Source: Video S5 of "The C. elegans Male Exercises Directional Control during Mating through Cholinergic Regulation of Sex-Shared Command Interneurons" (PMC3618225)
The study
The authors use cell ablation, optogenetics and mutants to ask which neurons control a male's direction of movement during mating. In the vulva search, a male presses his tail against a hermaphrodite and moves along her surface, normally backward, tail leading (scanning).

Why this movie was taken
It tests the male-specific interneurons PVY and PVX during scanning. The transgenic male expresses NpHR-EYFP, a light-driven hyperpolarizing channel, under the nlp-14 promoter, which is active in PVY, PVX and some other neurons. He was grown with all-trans-retinal, which NpHR needs to work, and carries lite-1(ce314), which reduces avoidance of blue light. In this assay, one virgin adult male is placed with five sluggish unc-64; lite-1 hermaphrodites on a bacterial lawn; 500 ms yellow light pulses (540/25 nm) are given during scanning. Single greyscale view; the EYFP tag is not described as a readout here. Printed clock: about 0.18 to 6.40 s. No scale bar; mean hermaphrodite length is 1044 µm.

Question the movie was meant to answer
Does the male's movement along the hermaphrodite change when the yellow light is given, and if so, how and when?

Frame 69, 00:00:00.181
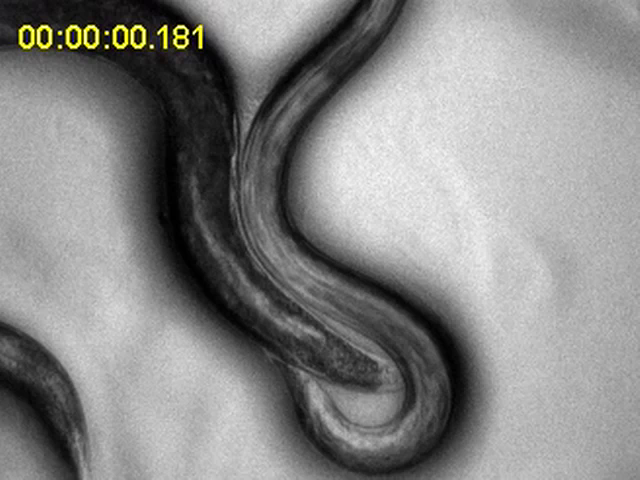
Two animals are engaged in mating: a slender, paler male and a thicker hermaphrodite, darkened by her granule-filled gut and kept sluggish by unc-64. During scanning, the male's tail rays and other tail sensilla detect her surface, and his motor system normally drives him backward while the ventral side of his tail stays pressed to her until he finds the vulva. Wiring and ablation work place male-specific interneurons such as PVY and PVX between this tail sensory input and the command interneurons for locomotion, notably AVA, which promotes backward movement. Here NpHR can pump chloride into nlp-14-expressing cells under yellow light and hyperpolarize them, testing whether their ongoing activity is needed to keep him backing. Because the promoter is also active elsewhere, an effect would not by itself single out PVY or PVX.

At present the male is in close contact. He lies along one flank of the hermaphrodite, bends sharply around her end, and holds his tail against her opposite flank, as expected during or just after a turn. That end is probably her tail, since the granular intestine reaches almost to the tip and no pharynx is evident. One frame cannot show his direction of travel, and nothing here marks a light pulse yet.

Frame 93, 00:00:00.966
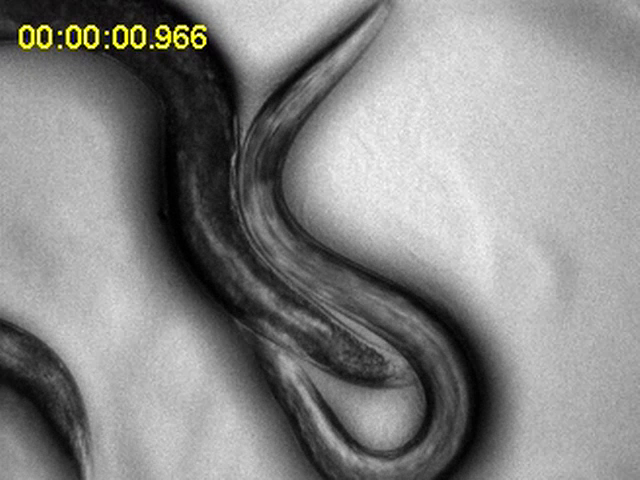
The male is backing, which settles the direction the first frame left open. His tapered head slides into view and follows his body toward the hermaphrodite's tail, while his own tail advances along her opposite flank, away from her tail tip. A darker region behind his pale anterior, probably the start of his intestine, moves the same way along her side. She barely moves, so he is supplying the motion.

The movement is continuous, with no pause or reversal. His bend around her tail widens as he backs, probably because his anterior body is arriving faster than his tail advances, so the slack bows outward. His tail stays against her, so contact cues from the rays and other tail sensilla are probably still sustaining the backward drive through AVA-type command neurons. This is ordinary scanning after a turn, the baseline against which to judge silencing. No light effect is visible yet, and nothing marks a pulse.

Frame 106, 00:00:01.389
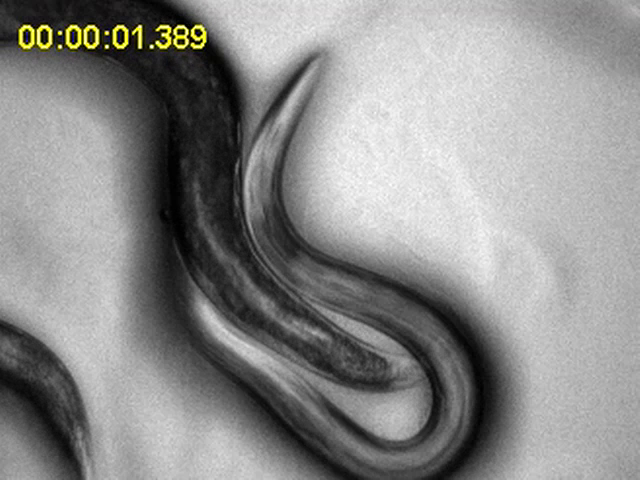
The male is still backing and picks up speed, so his backward drive is intact. Through the first half of the interval his tail creeps along her flank. It then advances clearly faster, away from her tail tip, while his head keeps withdrawing toward her tail along the other side. The slack from the previous interval is being taken up: his posterior body now lies flatter along her flank, and the loop below her tail has drawn in.

His bend stays around her tail while his body slides through it. Each segment must therefore bend on arrival and straighten on leaving, a wave travelling tail to head relative to his body. In other work, A-type motor neurons under AVA drive such backward waves (PMC5780044), and tail contact probably keeps them engaged here. The speed-up may simply be this wave pulling his posterior straight. The lawn brightens by only a few percent at 1.389 s, which may be the leading edge of a pulse but could be chance. He neither stops nor reverses, so there is no sign of silencing yet.

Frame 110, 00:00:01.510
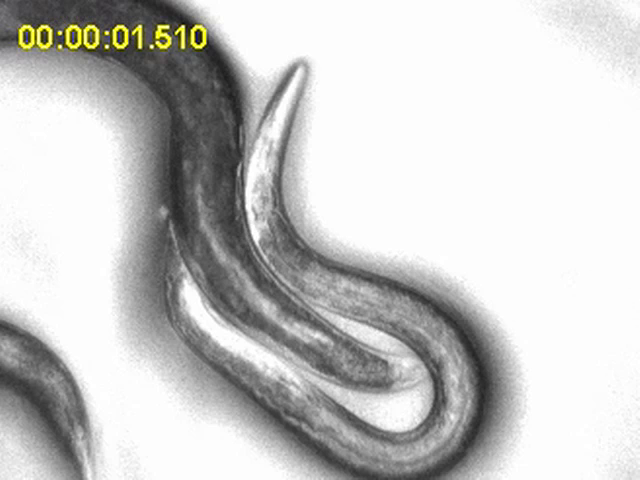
The male is already losing speed as the yellow pulse probably begins. The whole field, bare lawn included, brightens sharply just after 1.389 s and further by 1.510 s, which is a change in illumination rather than in the animals. NpHR should now be pumping chloride into his nlp-14-expressing neurons, PVY and PVX among them, and starting to hyperpolarize them.

Up to 1.45 s he backs nearly as fast as before. By 1.51 s his tail, posterior and head have all slowed to about half that pace or less, while still moving backward: his head creeps toward her tail and his tail edges away from her tail tip. Because both ends slow together, this is braking of the whole body rather than slack being stored at one end.

The slowdown follows the first clear brightening by only about 0.1 s. In other work NpHR currents rise within milliseconds, so most of this delay is probably downstream, as command neurons, motor neurons and contracting muscle lose the backward wave. Braking this early fits a need for ongoing nlp-14 activity, but a brief dip in speed, or a response to the light itself, could look the same.

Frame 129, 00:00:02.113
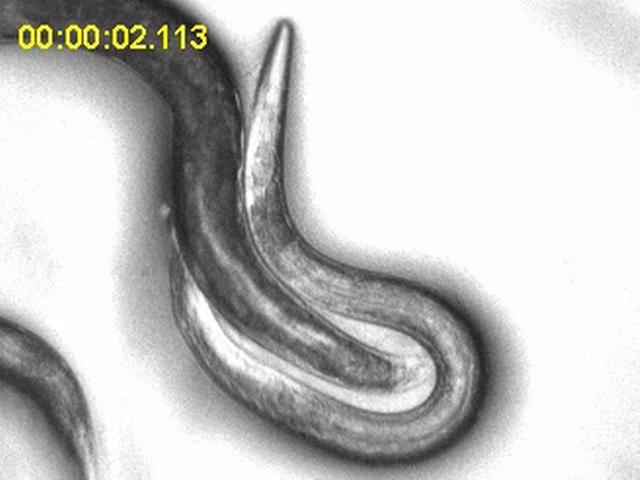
The male has stopped backing and switched to forward movement, the first reversal of direction after the probable light onset. He is almost still at 1.57 s, his head is advancing away from her tail by 1.63 s, and it continues steadily to 2.11 s at roughly a third of his earlier backing speed. The pale-to-dark boundary behind his anterior shifts the same way, so his body is travelling rather than just his head swinging.

His anterior leads: it first pulls slack out of the loop around her tail while his posterior holds its place. From about 1.8 s his posterior follows, drawing back slightly toward her tail tip along her opposite flank. The forward movement therefore reaches his whole body, though his tail covers far less ground than his head.

He halts roughly 0.1 to 0.2 s after brightening and moves forward within about 0.2 s, consistent with hyperpolarized nlp-14 neurons withdrawing excitation from AVA, probably letting AVB and B-type motor neurons drive forward bending. Because tail contact appears to persist, loss of touch is an unlikely trigger. The field is still bright, so light has probably not ended. A spontaneous switch, residual light avoidance or other nlp-14 cells remain possible.

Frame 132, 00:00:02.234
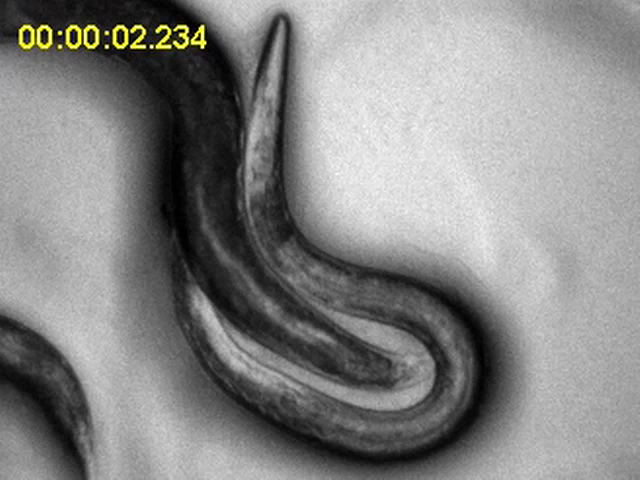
The yellow pulse is probably ending: the whole field, bare lawn included, dims by 2.174 s and further by 2.234 s. The bright period lasted roughly 0.7 s by the printed clock, somewhat longer than the nominal 500 ms, so the light edges are only approximate.

The male nevertheless keeps moving forward. His head tip advances slightly and steadily away from her tail, with no pause as the light falls, and the loop around her tail draws in a little more. His tail stays against her opposite flank, so contact has not been lost.

NpHR pumping normally stops within milliseconds of darkness, but the nlp-14 neurons must regain their activity and drive AVA again before backing can resume. At worm scale inertia is negligible, so his continued advance means his motor circuit is still actively driving forward bending. About 0.1 s of dimming is too short to tell whether the switch depends on continued light or outlasts it.

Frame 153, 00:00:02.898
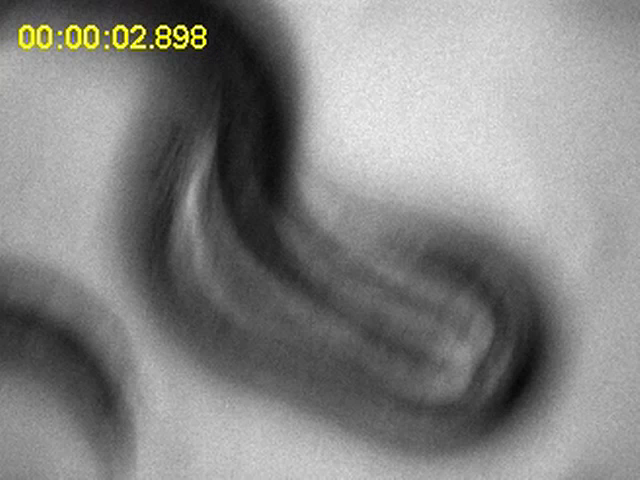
The male has resumed backing soon after the probable end of the yellow pulse, so the switch to forward movement was brief and reversible. His anterior begins to withdraw toward her tail at about 2.30 s, clearly by 2.36 s, and is near full speed by 2.42 s. His posterior starts within the same few hundredths of a second and advances along her opposite flank, away from her tail tip, so the whole body is backing while still wrapped around her.

The lag from dimming is roughly 0.1 s to the first movement and 0.2 s to full speed, similar to the lag at onset. Once NpHR pumping stops, nlp-14 neurons probably recover and again excite AVA, which re-engages A-type motor neurons. He restarts without a fresh search, so his tail contact probably kept supplying the sensory drive that silencing had interrupted. He backs about as fast as before the pulse, so rebound firing need not be invoked. The timing strengthens a light effect over a chance switch, but one pulse cannot exclude residual light avoidance or single out PVY. By 2.90 s, blur of the whole field hides finer movement.

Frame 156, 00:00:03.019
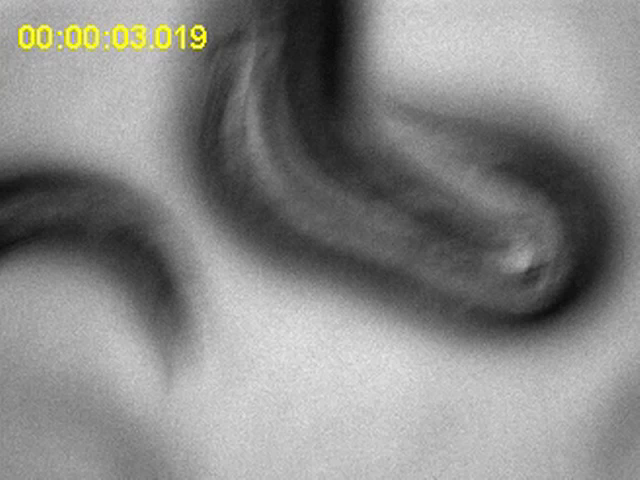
The male stays wrapped around his partner's tail, but whether he is still backing cannot be read in this interval. The whole field, including the separate neighbouring worm, shifts together as the view is recentred, and defocus blurs every outline, so neither his anterior nor his tail end can be placed against her. The apparent narrowing of the pale gaps between the two bodies is probably defocus too.

He has probably not changed state. His loop around her tail keeps its form, and the last sharp view, at about 2.84 s, showed him backing at full speed. The field does not brighten as it did at 1.4–1.5 s, so nothing suggests a second pulse that would silence the nlp-14 neurons again and withdraw excitation from AVA. A moving stage could itself stimulate touch neurons, so his direction needs a sharp view.

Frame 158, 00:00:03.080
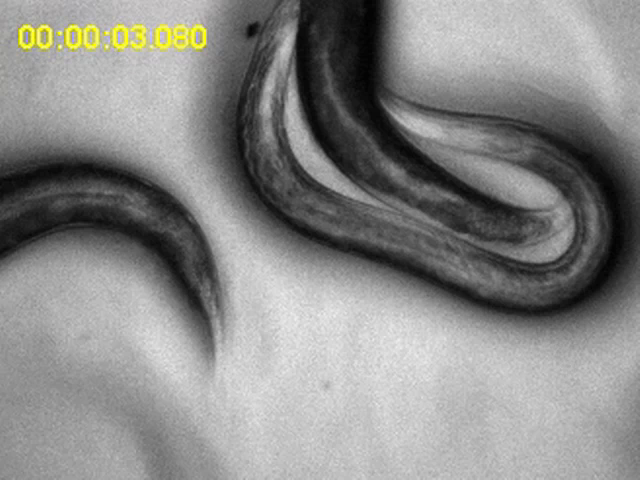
The male is still wrapped around his partner's tail in the scanning posture, and sharp focus shows that he carried on backing through the recentring. Set against her body, his pale anterior now meets her flank nearer her tail than in the last sharp view at about 2.84 s, and his posterior bows slightly further outward. He shows no return to forward movement.

His contact has two zones. The pale region just ahead of his tail end reaches her opposite flank at the edge of view, and the tail end itself lies just beyond it. Further forward his body lies along her flank near her tail tip, while between these zones it arches away and leaves an open gap. The sensory drive to AVA therefore probably still comes from the rays and other sensilla at his tail, where contact is held despite the arch. The field stays at its dimmer level, with no sign of a second pulse.

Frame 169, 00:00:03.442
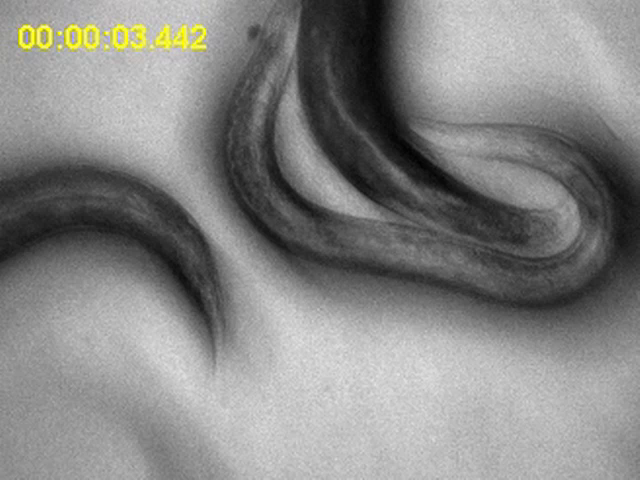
The male is still backing, now more than a second after the probable light offset, so the recovered backward drive is sustained rather than a brief rebound. His anterior withdraws toward her tail at a steady pace throughout, about half the speed of his restart before the view was recentred, while she and the neighbouring worm barely move.

His posterior bows further from her flank and the gap there widens. The region just ahead of his tail end, at the edge of view, stays pressed to her and advances at only about half the pace of his anterior, slowing further toward 3.44 s. His body is therefore feeding backward faster than his tail slides, and slack collects as a deeper bend just ahead of the tail. This bend may be passive buckling, or a new backward wave started by posterior A-type motor neurons under AVA. Its concave side faces her and is probably ventral, so ventral muscle contraction could also hold his tail in contact. The lawn does not brighten, so the paler bodies at 3.442 s reflect defocus, not a second pulse.

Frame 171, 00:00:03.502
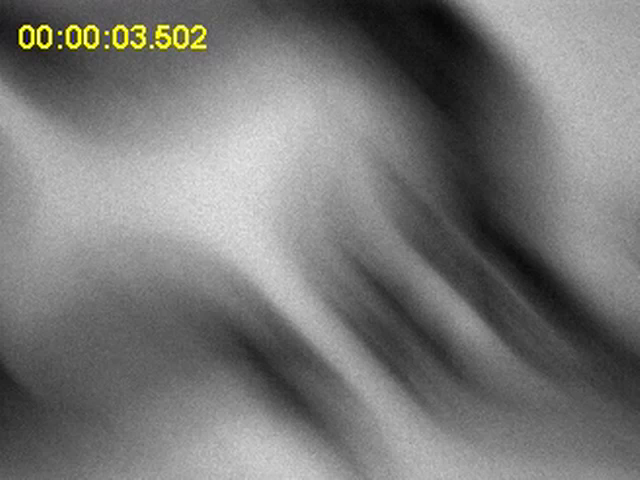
The male's behaviour cannot be read at this moment. He, his partner and the neighbouring worm are all smeared along the same diagonal, so the stage is moving beneath them, probably to recentre his tail, which had reached the edge of view. Neither his direction of travel nor his tail contact can be followed through the smear.

He has probably not changed state. Only 0.06 s has passed, less than the roughly 0.1 to 0.3 s he took to switch direction after the light changes. The lawn also stays near its previous brightness, with no sign of a second pulse that would silence the nlp-14 neurons again. A moving stage could itself stimulate his touch neurons, but he kept backing after the earlier recentring near 2.9–3.0 s, so such a jolt does not obviously override the tail-driven backward command. Whether backing continues must be judged once the animals are sharp again.

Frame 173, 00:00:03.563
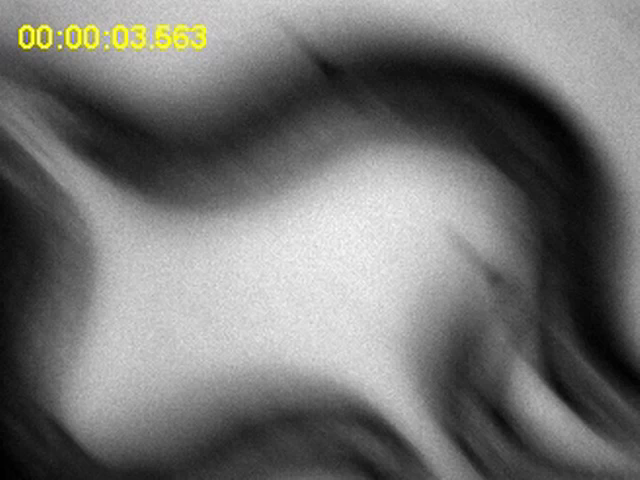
The male still shows no readable change in behaviour. He, his partner and the neighbouring worm have all shifted by about the same amount along the diagonal of the smear, so this is the stage still carrying them, not locomotion. The bodies keep roughly the same arrangement relative to one another, so nothing suggests that he has broken away. Streaking still hides whether his tail sensilla touch her and which way he is travelling.

The bodies look darker while the bare lawn looks slightly lighter. A second yellow pulse should brighten both, so less smearing probably explains the stronger contrast. The nlp-14 neurons are therefore probably free of NpHR pumping and, if tail contact persists, still helping AVA sustain backing. That state is carried over from the clear view before 3.44 s and is not shown here, so this interval adds no evidence about silencing.

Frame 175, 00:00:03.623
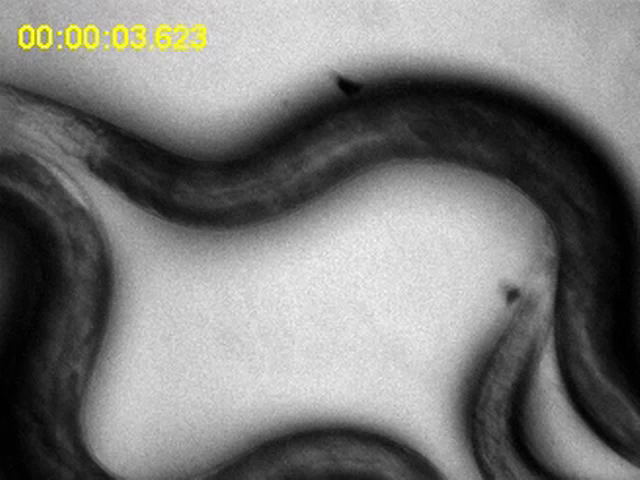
The male has kept his scanning contact through the stage move, which confirms the state I could only carry over at 3.563 s. With the animals sharp again, his slender posterior curves up to his partner's inner flank and its pale, tapering end meets her cuticle, probably through the translucent fan and its sensory rays. The body just ahead of his tail still arches away, leaving the gap seen at 3.442 s, so her input probably still reaches him mainly at the tail.

His tail and her body have shifted almost equally in the view, so he has made no clear advance along her in these 0.06 s. That does not show he has paused, since earlier slack collected ahead of a slow tail, and his head is out of view. The lawn shows no brightening like that of the first pulse, so the nlp-14 neurons are probably unsilenced and still supporting AVA-driven backing, though direction needs later frames.

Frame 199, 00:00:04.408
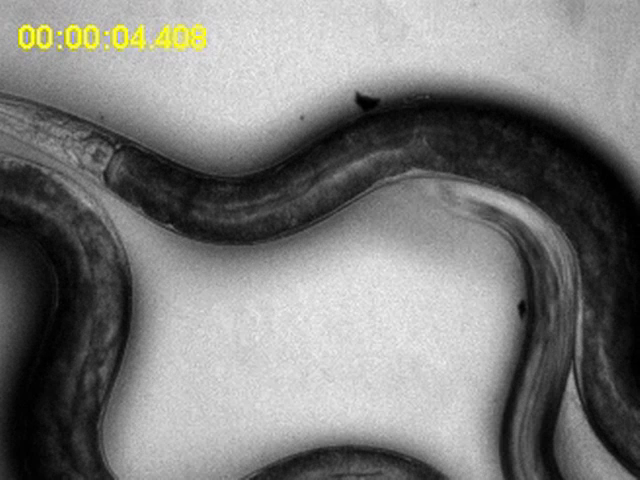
The male is clearly backing again, nearly 2 s after the probable light offset, so his recovered drive supports sustained scanning. His tail creeps headward at first, gains speed from about 3.7 to 4.0 s, then slides steadily along her flank, covering roughly one to two of her body widths by 4.41 s while she stays almost still. As she comes into focus, a pale pharynx-like region meeting the dark intestine marks her anterior at the far end. This supports the earlier call that he turned around her tail, and shows he is now moving headward along her.

His posterior, arched away from her at 3.62 s, flattens and curves to fit her flank, so the slack stored there is probably being spent as tail advance. Ventral bending by posterior muscles probably keeps his fan and rays pressed to her around this bend, maintaining the sensory drive to AVA. The lawn does not brighten, and he neither stops nor reverses, as expected if PVY, PVX and other nlp-14 neurons remain unsilenced.

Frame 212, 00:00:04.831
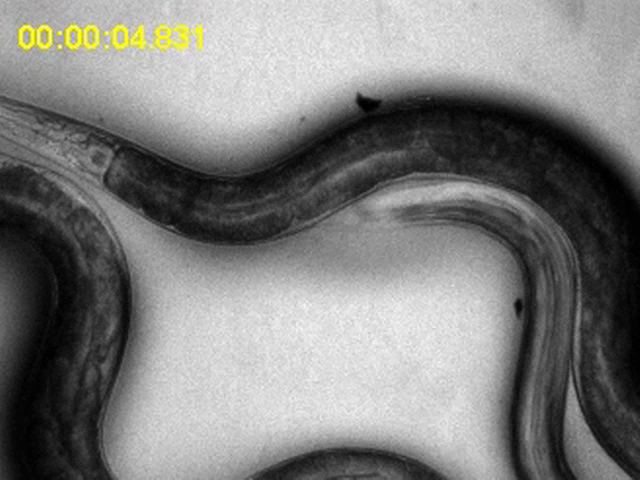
The male keeps backing at a nearly steady pace, so the drive recovered after the pulse now supports smooth scanning rather than bursts. His tail advances headward by roughly one of her body widths in 0.42 s, without pause or reversal, while she barely moves.

His bend stays fixed against the curve of her body while more of his posterior slides through and straightens beyond it. The bend therefore travels headward relative to him, as a backward wave should, and his tail lies along her flank where her inward curve begins to turn outward. A-type motor neurons under AVA probably pass the wave along, while ray input adjusts ventral bending to her contour.

He shows no stop that would suggest vulva detection, perhaps because he is scanning her dorsal side. The lawn stays at its dimmer level until a rise of only 2–3% at 4.831 s, like the small step just before the first pulse. His pace does not change with it. Uninterrupted backing up to here fits nlp-14 neurons free of NpHR silencing, but cannot show which of them matter.

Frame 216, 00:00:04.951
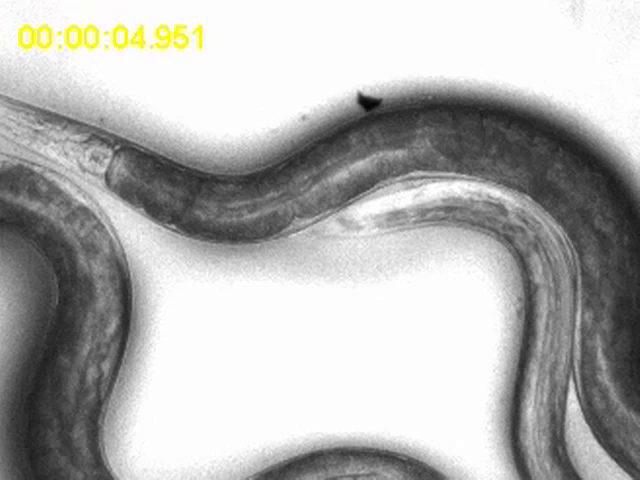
The second yellow pulse has probably begun: bare lawn and all the animals brighten together by 4.891 s and further by 4.951 s, as at the first onset. NpHR should again be hyperpolarizing the male's nlp-14-expressing neurons, including PVY and PVX.

The male still backs. His tail edges headward along his partner's inner flank by perhaps a quarter of her body width, while she stays still. He holds his earlier pace to 4.89 s, and by 4.95 s the body ahead of his tail moves perhaps a quarter more slowly, too little to separate from ordinary variation. Stronger light reveals more of his pale tail end, probably the fan. His posterior bend still fits her curve and his tail remains against her, so ray input probably continues.

In the first pulse he had braked clearly by a similar moment, so any loss of drive here is weaker or later. He now has steady scanning and intact contact as a baseline; a halt or switch to forward movement within the next few tenths of a second would make coincidence much less likely.

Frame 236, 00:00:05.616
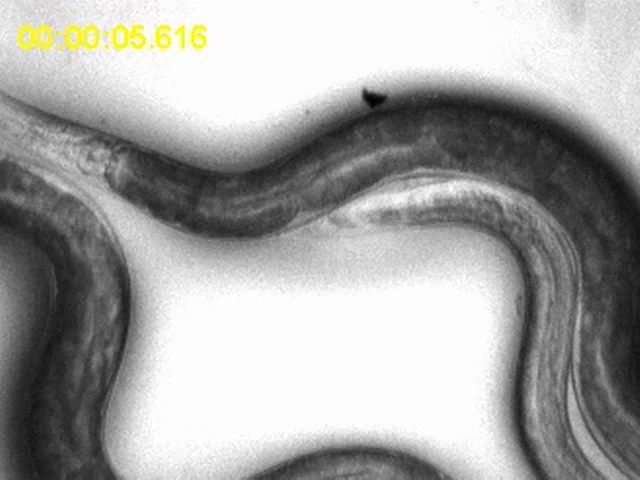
The male has stopped backing during the second probable light pulse, repeating the loss of backward drive in the first. He brakes abruptly: by 5.01 s his tail and the body ahead of it slide headward at only about a third of their earlier pace, and by about 5.13 to 5.19 s they are still, holding the same place on her inner flank to 5.616 s. He slows sharply about 0.1 to 0.2 s after brightening and halts after about 0.25 to 0.3 s, slightly later than in pulse one. His tail end stays against her and she barely moves, so neither lost contact nor resistance from her explains the stop.

His visible tail does not move forward. His more anterior body draws very slightly closer to her side, perhaps because forward bending is pulling out slack before it reaches the tail, as in pulse one. His head is out of view, so this remains a guess.

Hyperpolarized nlp-14 neurons probably again withdrew excitation from AVA. A repeated, time-locked response makes coincidence less likely, though not residual light avoidance. The lawn begins to dim at 5.616 s, so the pulse is probably ending.

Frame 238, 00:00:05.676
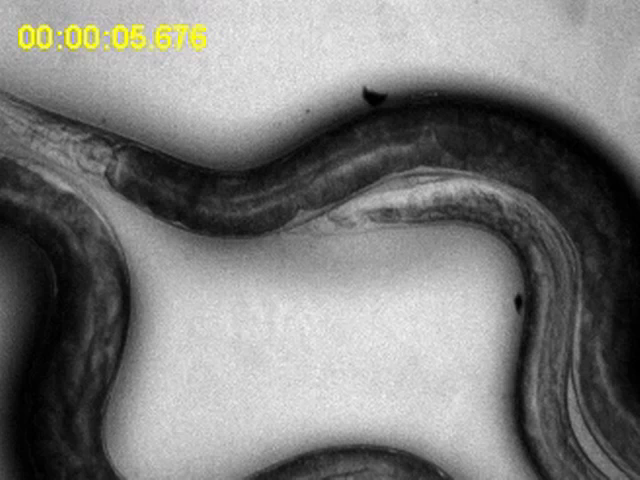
The male stays stopped as the second probable yellow pulse ends, so his backward drive has not yet recovered. The lawn dims well below its level at 5.616 s. This puts the bright period at roughly 0.7 to 0.8 s, about as long as the first. The internal markings of his tail and the bend ahead of it hold their places along his partner's inner flank, and the narrow gap beside his more anterior body is unchanged. The pale tail end looks longer only because dimmer light reveals its thin edge, probably the fan, still lying against her.

NpHR pumping should be ceasing, but PVY, PVX and the other nlp-14 neurons probably need time to regain activity and re-excite AVA. After the first pulse, he took about 0.1 to 0.2 s to resume backing, so these 0.06 s of dimming are too short to expect it. With contact kept, a restart soon would again tie the stop to the light.

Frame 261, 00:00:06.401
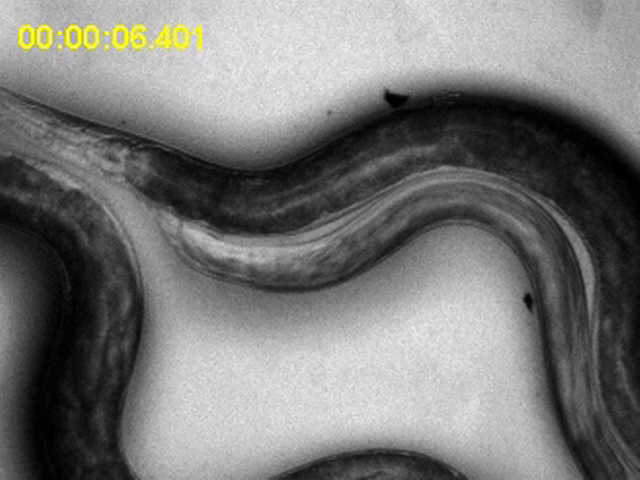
The male resumes backing after the second probable yellow pulse, completing a second cycle of backing, interruption and recovery. His tail begins to slide headward by about 5.74 s and is at full speed soon after 5.80 s, roughly 0.1 to 0.2 s after the lawn began to dim, matching the first recovery. It then holds a brisk, nearly steady pace, about one and a half times that before the pulse, covering about two and a half of her body widths and nearing the base of her pharynx. She barely moves.

Ending NpHR pumping probably lets nlp-14 neurons excite AVA again and restart A-type motor neurons; the faster pace may hint at rebound, or may be ordinary variation. His posterior bends around each curve of her flank as it arrives, with its tip still against her, so ray input was probably available throughout and only its route to backward drive was interrupted.

Both pulses stopped backing, but only the first clearly drove him forward. Losing backward drive may therefore be the more consistent effect. In the study's companion movie, a male grown without retinal slowed but kept backing through a similar bright period, which argues against light avoidance. One male each, and a promoter active in other cells, still cannot single out PVY or PVX.

